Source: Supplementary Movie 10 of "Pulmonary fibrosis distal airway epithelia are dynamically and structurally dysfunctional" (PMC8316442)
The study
The authors grow primary human airway epithelial cells, from people with idiopathic pulmonary fibrosis (IPF) and from controls, as confluent layers at an air-liquid interface (ALI) on porous Transwell membranes. They film the layers and measure cell movement and cell shape, and test what EGFR and YAP signalling do in them.

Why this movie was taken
It is one of a set of IPF distal-airway (under 2 mm diameter) cultures filmed from day 14 to day 16 of ALI, either untreated or given an inhibitor. This culture received AG-1478, an EGFR inhibitor. By the methods, cells were kept in starvation medium for 24 h, treated for 2-4 h, washed, and put in fresh medium without inhibitor before imaging. Single panel, phase contrast, no fluorescent marker, 20x. One image every 20 min for 48 h; the red clock at top left reads hours:minutes, from 00:20 to 48:00. Scale bar 100 µm.

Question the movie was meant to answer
How do the cells in an IPF distal airway layer behave over 48 h after EGFR inhibitor treatment, and does any movement change with time?

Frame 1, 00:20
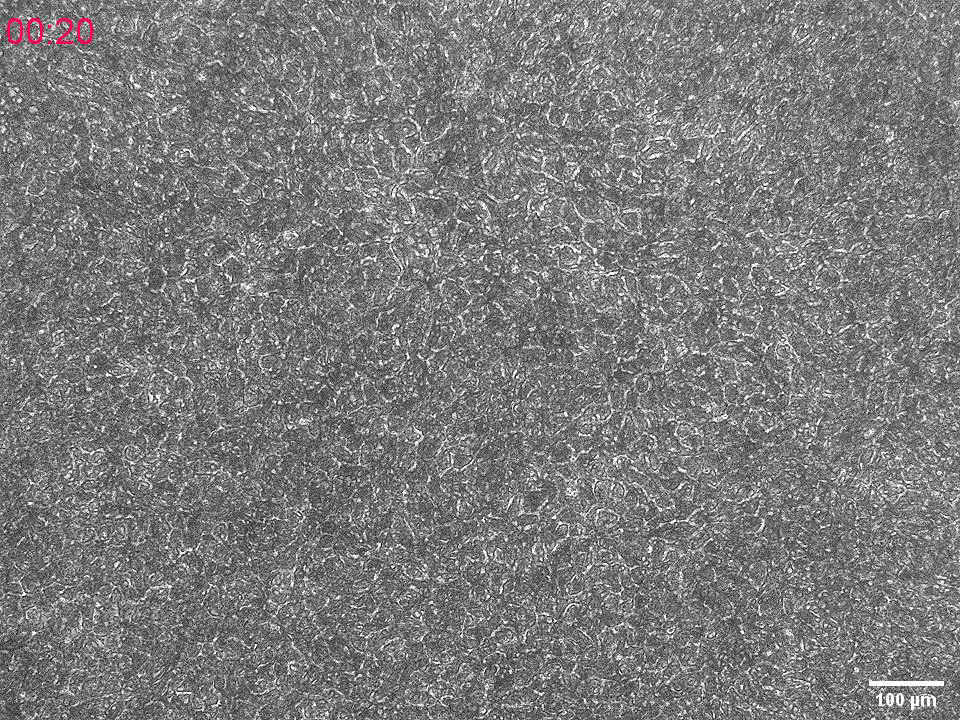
The airway cells form a closed, confluent layer on a porous membrane, fed from below and exposed to air above. Such cultures start as basal stem cells, and by about day 14 normally contain basal, secretory and early ciliated cells, with tight and adherens junctions joining neighbours at their apical ends. In maturing airway epithelia studied elsewhere, cells usually jam: they stop swapping neighbours and become nearly static. Unjammed layers instead flow in coordinated packs while staying intact, as can happen in injured or diseased epithelium.

EGFR, activated by ligands such as amphiregulin, can drive migration through ERK, PI3K and actin remodelling, with links to YAP. AG-1478 blocks its kinase reversibly. Because the drug was washed out before filming, the movie tests both whether a brief block leaves this IPF layer quiet and whether motion returns as signalling recovers.

At 00:20 the layer covers the whole field without gaps or a free edge, so any movement must occur among packed neighbours. Phase-bright, broken borders enclose rounded to somewhat elongated outlines, roughly 20-50 µm across, but cell types and overlapping layers cannot be separated. One frame cannot show whether the layer is jammed; that needs displacement over time.

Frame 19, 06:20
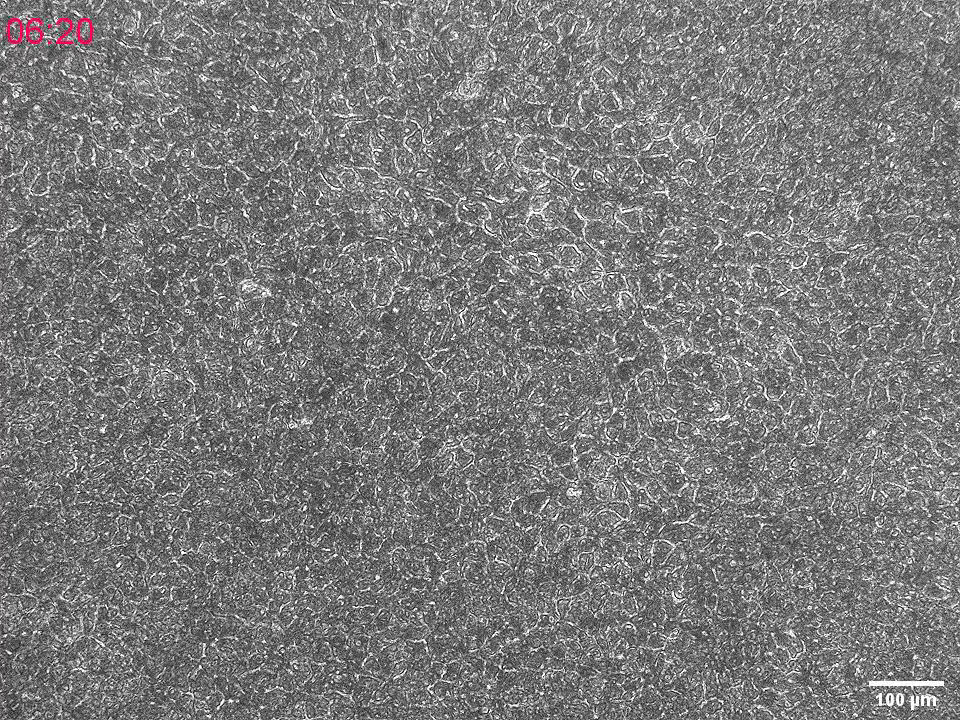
The IPF layer stays essentially jammed through these first six hours: cells adjust their outlines locally but do not flow past one another. Several distinctive curved borders in the upper-central region, and bright patches elsewhere, remain within about a cell width of where they began, with no shared direction of drift. Neighbouring borders bend, shorten or become visible from hour to hour, consistent with junctions fluctuating under actomyosin tension without enough force or fluidity to carry cells out of their places.

Borders in the upper half look more continuous by 06:20. That could mean rounder, tighter apical surfaces, but a small focus change would look similar. Small bright patches also appear, one from about 04:20 and another by 06:20; they may be cells rounding or bulging, though no extrusion or division can be confirmed.

The inhibitor is already washed out, so the quiet fits EGFR-driven motility not yet having recovered, but the prior starvation could contribute, and this movie has no untreated comparison.

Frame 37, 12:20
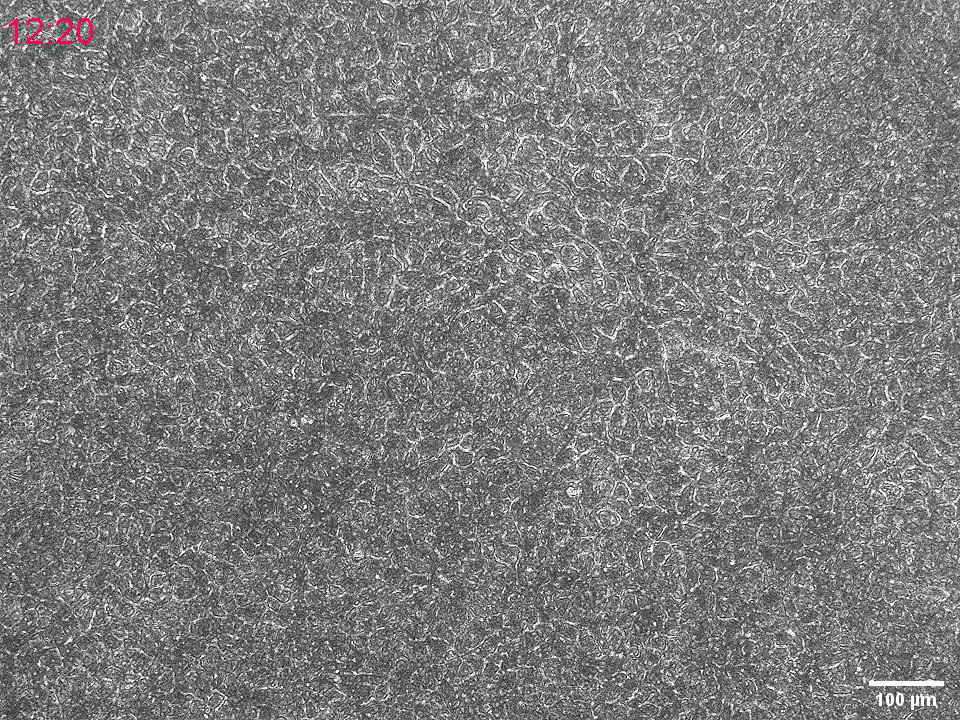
The IPF layer remains essentially jammed through 12:20, with no sign yet that migration restarts as the inhibitor's effect should be wearing off. An arched border right of centre and the long curved borders in the upper-central region keep their places hour after hour, while nearby outlines bend, fade or sharpen. These cells are probably pulling on shared junctions with actomyosin, but neighbours hold them in place and no shared direction of movement emerges.

A textured bright area, wider than a single typical outline, appears right of centre by 07:20 and largely fades by about 09:20. It could be cells briefly bulging or local fluid or mucus, but neither division nor shedding can be identified. A small bright body nearby stays fixed and unchanged; it may not belong to the living layer, so the persistent borders are the better evidence for arrest. Whether lost EGFR drive or starvation maintains this arrest remains unresolved.

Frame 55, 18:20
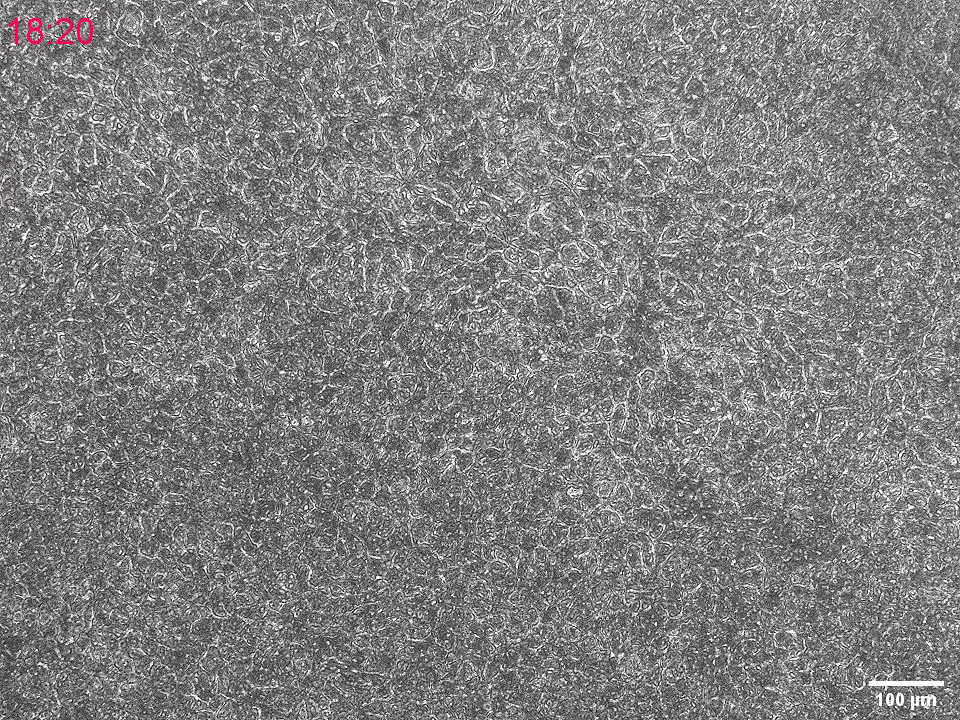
The IPF layer is still jammed at 18:20, so about 18 hours after the inhibitor was washed out there is no clear return of collective migration. The arched border right of centre keeps its place, and neighbours shift against one another by only about 0.6 µm over these six hours, a few per cent of a cell width, with no shared drift.

Within that arrest the visible surface changes. Several long curved outlines in the upper-central region are harder to follow, while compact rounded outlines just below them can be picked out. Junctions may be rebuilding under actomyosin tension, but borders lose clarity across the layer after about 14:00, most strongly on the right, so a shift in focus or surface height could explain much of the apparent break-up. More local are a narrow dark strip beside these cells, which deepens at about 13:40 and may be a shallow dip, and textured bright patches that appear near the centre and low in the field from about 15:40, probably cells bulging or fluid collecting above them; no gap or free edge is evident. Local change like this does not require EGFR-driven migration, and it does not show that signalling has recovered.

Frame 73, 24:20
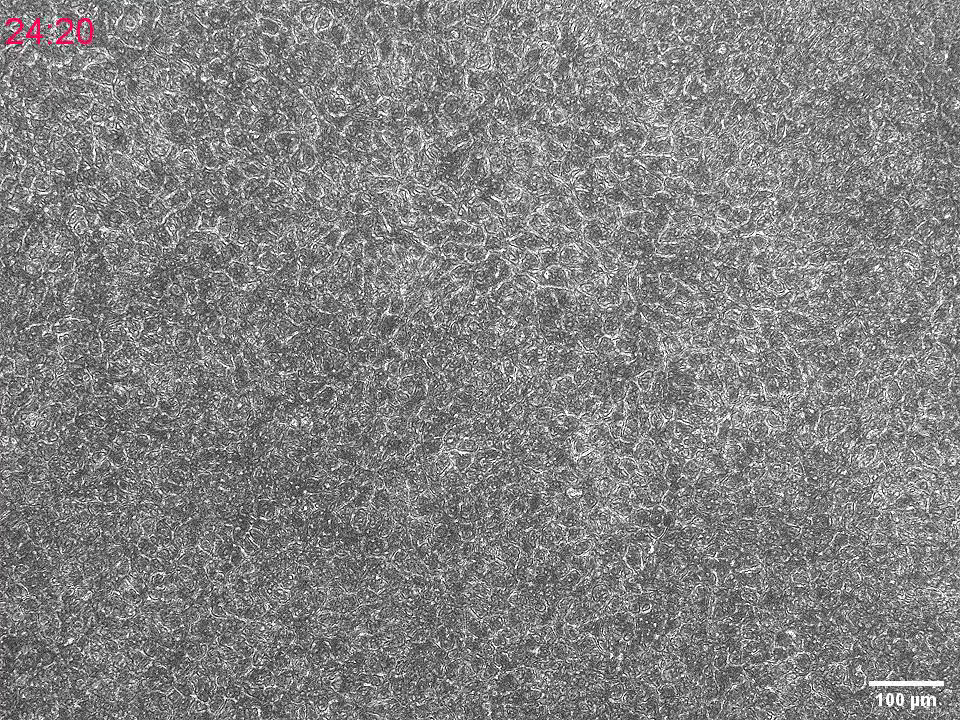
The IPF layer remains jammed at 24:20, halfway through the movie, so a full day without inhibitor has not visibly restarted collective migration. The ladder-like borders at the upper right of the central region and the compact rounded cells below them keep their places, with no common drift. The small jostling between neighbours has, if anything, settled: about 0.6 µm over these six hours, against about 0.8 µm in the first six.

Local change continues within this fixed arrangement. A patch of the upper-central layer a few cells wide, already darker than its surroundings when filming began, deepens modestly after about 21:00, perhaps because cells there flatten or sink slightly; no open gap is evident. The neighbouring dark strip becomes less distinct, which suggests it was a changeable surface contour. Many borders, including the arch right of centre, look fainter by 24:20, but the loss is gradual and shared across the layer, so a small focus shift could explain it.

Persistent arrest could mean that EGFR recovery is incomplete, or that restored signalling alone cannot overcome neighbours' mechanical restraint. The movie does not measure signalling.

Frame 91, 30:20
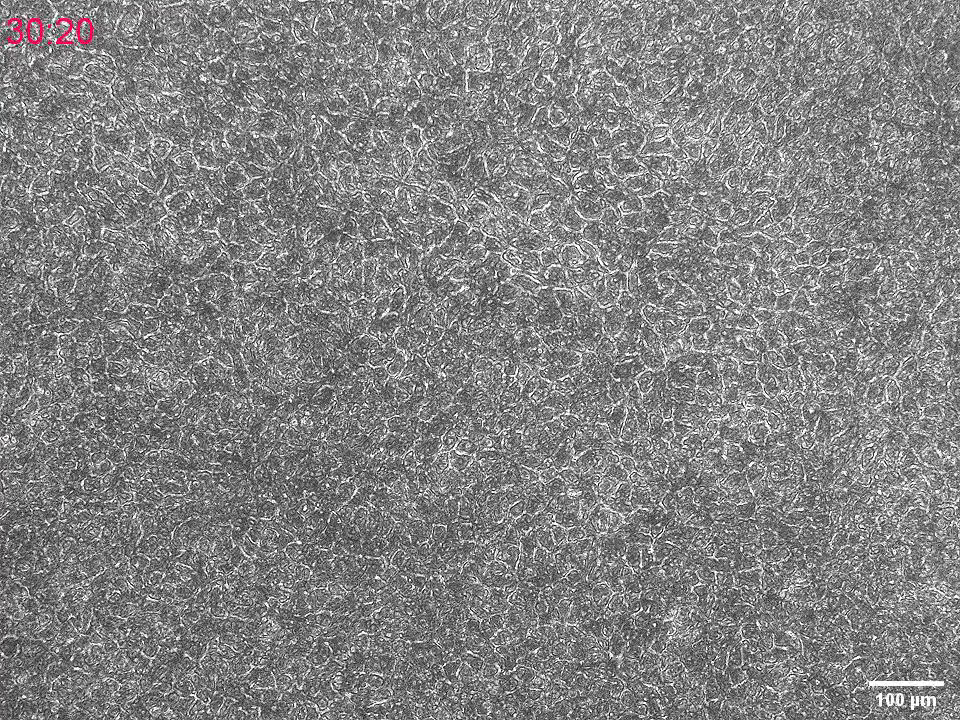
The IPF layer is still jammed at 30:20, so some 30 hours after washout there is still no visible return of collective migration. A star-shaped meeting point of borders in the upper-central region, and the dark area just above it, keep their places, and neighbouring cells show no common drift.

The clearest local change is a group of textured bright patches, each one to a few cells wide. Two appear in the left half at about 25:00-25:20 and another at the lower right at about 26:40; the lower-right one is still strong at 30:20, while those on the left are fading. Each stays over the same cells, as expected of cells doming or of secretion and fluid collecting above them, not of cells migrating in. Below the star-shaped junction an older patch dims in the last hour or so and a small neighbouring area darkens, probably through a local change in cell height; no gap opens.

The cells' outlines, faintest near 25:00, sharpen across the layer from about 27:00, and many right of centre look rounded to polygonal by 30:20. The earlier faintness was therefore not lasting junction loss, and so widespread a change points to focus more than to apical tightening. Whether EGFR signalling has recovered is unknown.

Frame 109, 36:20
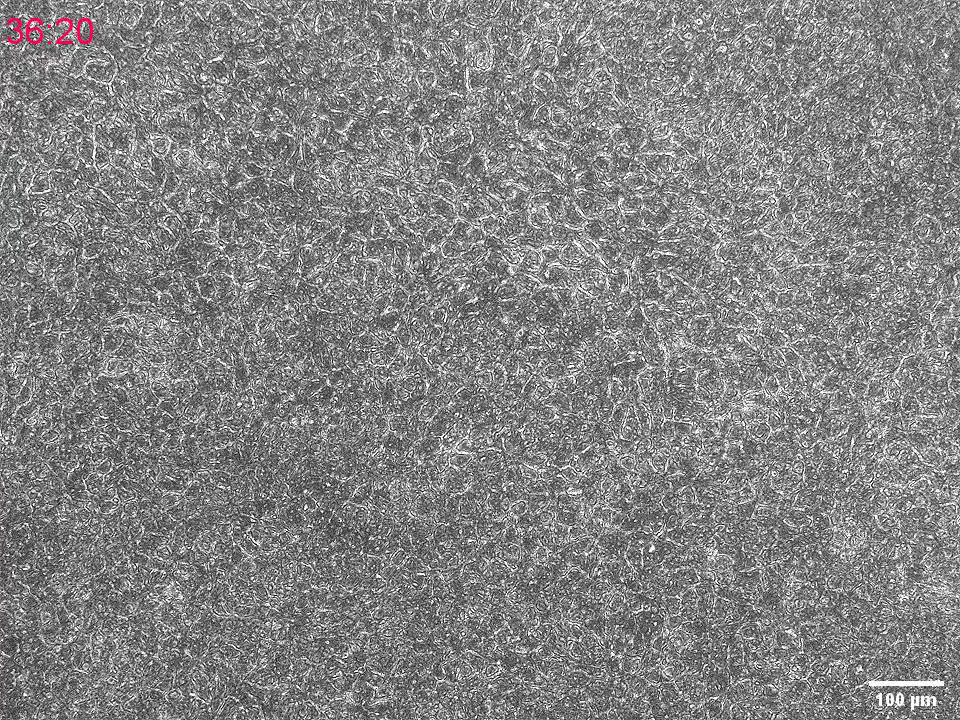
The IPF layer remains jammed at 36:20, with no visible return of collective migration some 36 hours after washout. A ring-like outline at the upper left, the straight border beside a compact textured cell near the top centre, and a small dark spot left of centre all keep their places, and no neighbouring group drifts together.

The cells' borders fade across the layer from about 31:00, stay faint from about 33:00 to 35:00, and partly return by 36:20 in all regions. This second reversible cycle weakens the idea that the clarity at 30:20 reflected apical tightening; focus or surface fluid is likelier.

Local changes stand apart from that cycle. A textured bright patch several cells wide forms left of centre from about 34:00, and two more form at the lower right from about 32:00 and 34:00; all three are still present at 36:20. They resemble the transient patch near 07:20 and are probably cells bulging slightly, or secretion or fluid collecting above them. Neither would require cells to migrate.

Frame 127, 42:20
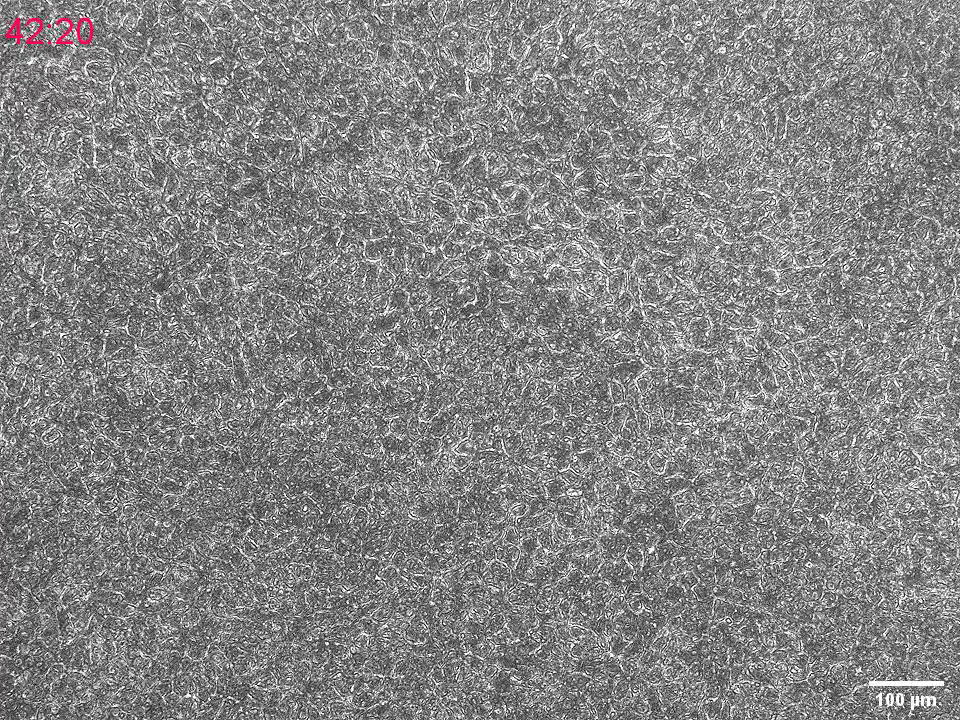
The IPF layer is still jammed at 42:20, so about 42 hours after washout the cells show no return of collective migration. A short hooked border beside the dark area at the centre, the straight border near the top centre and the ring-like outline at the upper left all hold their places, and no group of neighbours drifts together.

The textured patch left of centre fades by about 39:20, after some five hours, and one of the two at the lower right by about 41:20; the other persists at 42:20. Their limited lives favour bulging or surface fluid over lasting growth or piling up of cells. Two areas one to two cells wide darken instead. At the lower right the change is complete within one 20-minute step, by 37:40, and a curved border there is lost; in the upper-central region it develops between about 39:20 and 41:00. Both stay dark and no gap opens. So fast a step suggests a bulge collapsing, surface fluid clearing or a cell leaving the layer more than slow flattening, but none of these can be identified.

In the upper-central region, neighbours also redraw their borders in place. That suggests the cells remain mechanically active, so the arrest probably reflects confinement or insufficient migratory drive rather than a loss of contractility, though the movie measures no forces.

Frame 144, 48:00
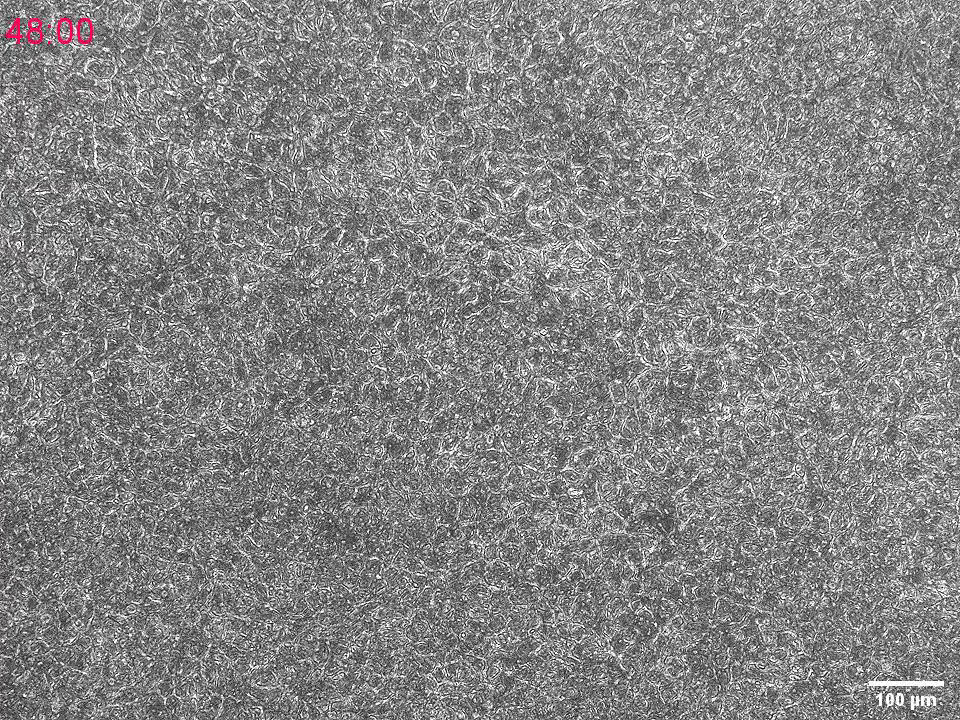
The IPF layer finishes the 48 hours still jammed, with no visible return of collective migration after the inhibitor was washed out. The forked border right of centre, the ring-like outline at the upper left and the dark area at the lower right keep their places, and neighbouring cells show no shared drift. Neighbours shift against one another by only about 0.5 µm in these last hours, as little as at any time before.

Cells still change locally. Beside the forked border, a patch a few cells wide darkens abruptly at 46:00 and is still dark at 48:00; the long-lived bright patch at the lower right, present since about 34:00, vanishes in the same step. Collapse of a bulge or loss of surface fluid fits such speed, and no gap opens. Just above the forked border, a rounded outline persists while its edge is redrawn, as expected if junctions remodel without cells trading places.

Removing AG-1478 was therefore not enough to restart flow within two days. The study's untreated IPF layer, filmed on the same schedule, streams at roughly 14-24 µm every 20 minutes, so the stillness here is not how its IPF layers must behave at this age. Reduced EGFR-YAP drive could have let the layer settle into a jammed state that outlasts the drug, but matched starvation controls and signalling measurements are still needed.

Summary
This IPF distal-airway layer behaves as a jammed epithelium: neighbours joined by junctions hold each other in place, while individual cells, probably under actomyosin tension, reshape their shared borders. In other work, EGFR activity can supply migratory drive; here it was blocked briefly and the drug removed before filming. From 00:20 to 48:00 the layer stays closed, and no stream or pack of cells appears. Groups of one or two cells followed in steps to 42:20 end a median of about 2 µm from where they began relative to the rest of the layer, and 95% within about 5 µm, well under a cell width.

Local change continues within this arrest. Dozens of textured patches, one to several cells wide, come and go, typically over about three hours and at the extremes over 20 minutes to 14 hours; most begin in the first day. Small areas darken abruptly at 37:40 and 46:00, and another by 41:00, without an open gap. Borders fade and return across the whole layer, faintest near 25:00 and 33:00-35:00, which focus or surface fluid could explain.

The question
The treated layer shows no collective migration at any time and movement does not restart. The slight jostling of neighbours declines, from about 0.8 µm per six hours at first to about 0.55 µm after the first 20 hours or so, then stays level. Exchange between single neighbours, or very slow creep beneath a partly fixed optical pattern, remains possible.

This movie alone cannot credit AG-1478 with the arrest, but the study's companion movies help. Its untreated IPF layer streams at roughly 14-24 µm every 20 minutes, whereas its untreated control layer and its verteporfin-treated IPF layer are also nearly still after the first hours. That fits EGFR or YAP drive being needed for flow. Donor differences and starvation are not excluded, and signalling is not measured. AG-1478 also disperses the Golgi in human cells, but in HeLa cells Golgi organisation recovered within 45 minutes of washout (PMC6797785), so that effect alone is unlikely to explain two days of arrest.

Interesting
First, textured patches appear and vanish within hours while the cells beneath keep their places. They could be mucus or fluid released by neighbouring secretory cells, or transient doming. I am confident they are transient, but unsure of their cause. Labelling mucus and membranes during confocal height imaging, then repeating after an apical wash, would distinguish these.

Second, at 37:40 and 46:00 small areas darken within one 20-minute step and stay dark. A bulge may collapse, surface fluid may clear, or a cell may be lost while neighbours close the surface. My confidence in any one is low. Live nuclear and junction markers with a caspase reporter, imaged every minute or two, would test this.

Third, the jostling settles during the first day and never rebounds after washout. The layer may be maturing further into a jammed state, or recovering from handling. I am fairly confident of the decline, which is small, and unsure of its cause. Tracking ZO-1-labelled cells with continuous, washed-out and no inhibitor, alongside phospho-EGFR and YAP localisation, would separate these.

